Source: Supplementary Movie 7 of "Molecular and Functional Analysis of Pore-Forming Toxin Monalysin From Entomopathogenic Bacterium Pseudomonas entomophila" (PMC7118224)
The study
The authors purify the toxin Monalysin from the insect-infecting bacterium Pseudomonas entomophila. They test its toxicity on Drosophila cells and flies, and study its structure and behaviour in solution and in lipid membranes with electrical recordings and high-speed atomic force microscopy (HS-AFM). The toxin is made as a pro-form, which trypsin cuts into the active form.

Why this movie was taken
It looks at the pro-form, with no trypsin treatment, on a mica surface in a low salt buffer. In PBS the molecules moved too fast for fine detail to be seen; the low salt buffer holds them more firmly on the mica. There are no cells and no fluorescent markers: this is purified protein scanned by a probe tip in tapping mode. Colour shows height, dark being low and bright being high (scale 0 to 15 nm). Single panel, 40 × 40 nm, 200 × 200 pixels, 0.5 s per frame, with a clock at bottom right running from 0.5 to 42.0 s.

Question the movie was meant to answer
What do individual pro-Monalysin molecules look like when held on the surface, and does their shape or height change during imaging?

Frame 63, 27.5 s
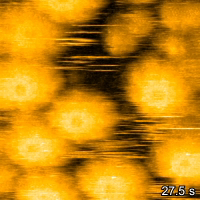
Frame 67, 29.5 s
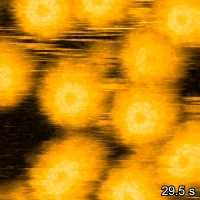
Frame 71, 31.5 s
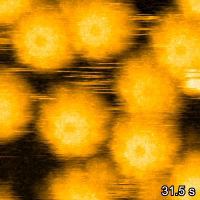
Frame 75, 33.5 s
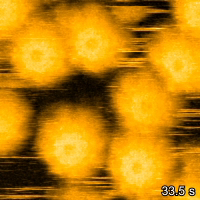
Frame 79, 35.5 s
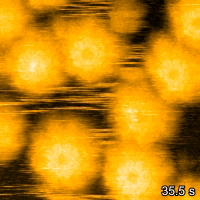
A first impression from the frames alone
A near full-width pro-Monalysin variant stays about 1 nm lower than its neighbours, with a one-sided arc instead of a full ring. Frames: the body is almost as broad as its ringed neighbours, but its top reads about 1 nm lower through about 14.5 s of drift and changing scan shape. Its arc is one-sided at first, streaky at 35.5 s, and a faint, nearly complete ring by 42.0 s. Adjacent complexes keep strong rings in the same scans, so a shared baseline or tip change does not explain it. Knowledge: a single nine-subunit disc should be near half height, and the study's trypsin-cut toxin is lower still. Inference: this may be a tilted double disc, one lacking a few subunits or ordered surface segments, or a slightly compressed state. If it is structural, uncut toxin on mica is not one uniform form. One particle only.

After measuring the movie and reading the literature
One double-ring toxin particle appears tilted, not smaller
One uncut Monalysin particle reads about 0.9 nm lower than its neighbours with a one-sided ring in all 30 frames it is seen, and subtracting a single tilt of about 14 degrees leaves a nearly normal full ring, so it is best read as a complete but leaning particle.

What could not be tested comes first: this is one particle, its start was not recorded, raw heights are unavailable, and the images of Supp. Fig. 8, which show this experiment, would not open. The cause of what follows is therefore inferred.

Uncut Monalysin is drawn by its authors as two stacked discs joined by a flexible layer, about 14 nm tall against about 5 nm for one disc. In the low-salt movie nearly every particle shows a flat ring with a central pore. One reads lower, with an arc on its left.

That is real. In 30 of 30 frames its ring is below its neighbours, by 0.85 +/- 0.19 nm. The left stands higher than the right in 26 of 26 aligned frames, by 0.8-0.9 nm, while five neighbours average between -0.16 and +0.19 nm. It crosses about 110 pixels with the offset intact, so levelling of one part of the image is not the cause. The reported growth from arc to near-complete ring is not supported: pore-centred profiles match in both halves, though the tilt eases from about 15 to 13 degrees.

The first reader said a simple tilt plane would refute a distinct form. That test was run. In 30 of 30 single frames the difference from an average neighbour is mostly a plane of 10.8-18.1 degrees, always up to the left. Other particles in frames 67-92 have a median of 2.6 degrees; 2 of 73 fits pass 8 degrees, both on one streaked particle. Once the plane is removed the averaged ring stands at 12.1-12.3 nm all round, against 12.2-12.3 for neighbours. The arc is best read as a full ring that leans. Two results are less tidy: the pore stays shallower (0.64-0.71 against 0.90 nm), and the flanks fit the plane less well.

A flat-ended cylinder tipped on flat mica would have a higher centre, not one nearly 1 nm lower. A hinge near the left rim would fit frames 67-79, where the left flank is at about neighbour height. It fits frames 80-92 poorly, where that flank is 0.7-1.3 nm low. A rounded particle leaning and sinking, or a damaged lower disc, remains open.

No second particle shows a steady low tilt. The paper's passages do not mention one; Fig. 4E has an unremarked low tail at 10-12 nm in another buffer, without ring detail. Loose double rings with a cleft are already known for proteasome alpha7. What is left is one tilted pro-Monalysin particle, a modest example of a known kind.

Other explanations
1. Whole-particle tilt on a rounded or uneven base (about 33%). For: Fig. 7 draws round ends, and the left flank is also low in frames 80-92. Against: by my estimate an 11 x 14 nm ellipsoid at 14 degrees lowers the pore only ~0.3 nm, so sinking or compression is also needed.
2. Missing or collapsed subunits in the LOWER disc on one side (about 10%). It would tilt an intact upper disc the same way and cannot be separated from above.
3. Missing subunits in the UPPER disc (about 7%). Against: after plane removal the ring is level within about 0.1-0.2 nm with no notch. Tip blur could hide a small one, and the pore is shallower than normal.
4. Levelling, scan lag, tip or adsorbate artefact (about 8%). Against: particles in the same frames have median tilt 2.6 degrees and the offset survives a ~110-pixel move. A speck under the particle is not excluded.
5. Side-lying double disc (about 3%). For: ~11 nm height is near the diameter. Against: level full ring with a pore after plane removal.
6. Uniform compression (about 3%). Against: it gives no side-to-side difference.
7. Single disc (<1%). Against: 11.3 nm on this scale against 5.3 nm.

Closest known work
Nearest opened: PMC5684232, HS-AFM of proteasome alpha7 double rings. About 60% wobble, with a transient cleft between stacked rings, and pairs split into half-height rings. Same: loose stacking of two homo-oligomeric rings by HS-AFM. Different: another protein, seen from the side and moving; here one toxin particle, from above, static for ~15 s. What is left as new: one tilted pro-Monalysin particle with a measured angle, nothing about mechanism.
PMC4714976 (opened): pressing on perfringolysin O prepores drives a ~4 nm collapse. Same: height loss of a toxin ring by AFM. Different: single ring on a membrane, far larger, not a tilt.
PMC5984625 (ClpB, abstract only): HS-AFM of round, spiral and half-spiral rings; different protein and cause.
PMC4841516 (abstract only): listeriolysin O arcs on membranes; real arcs, unlike the tilted full ring here.
PMC7118224: source paper, opened. The recombinant Monalysin structure paper (its ref. 26) did not come up in the search and was not read.

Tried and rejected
Centroid-based dip depth suggested the ring filled in with time; re-centring on the pore gave the same profile in both halves. Search for a second tilted particle: 268 earlier fits gave 20 above 8 degrees. 12 are the small peaked object; 5 are one streaky upper-left particle in frames 18-24 (8.4-13.7 degrees, direction changing, offset -0.1 to +0.4 nm, so not lowered); the other 3 are isolated frames, two of them in scans stretched by drift. None repeats the steady low tilt. Low peaks in Movie 5a (13.8% lie 0.6-2 nm under the median) were not counted: 2 nm scan pixels, touching particles, no rings. Small bodies beside the particle in frames 63-64 read ~8.4-8.7 nm and were not identified as single discs.

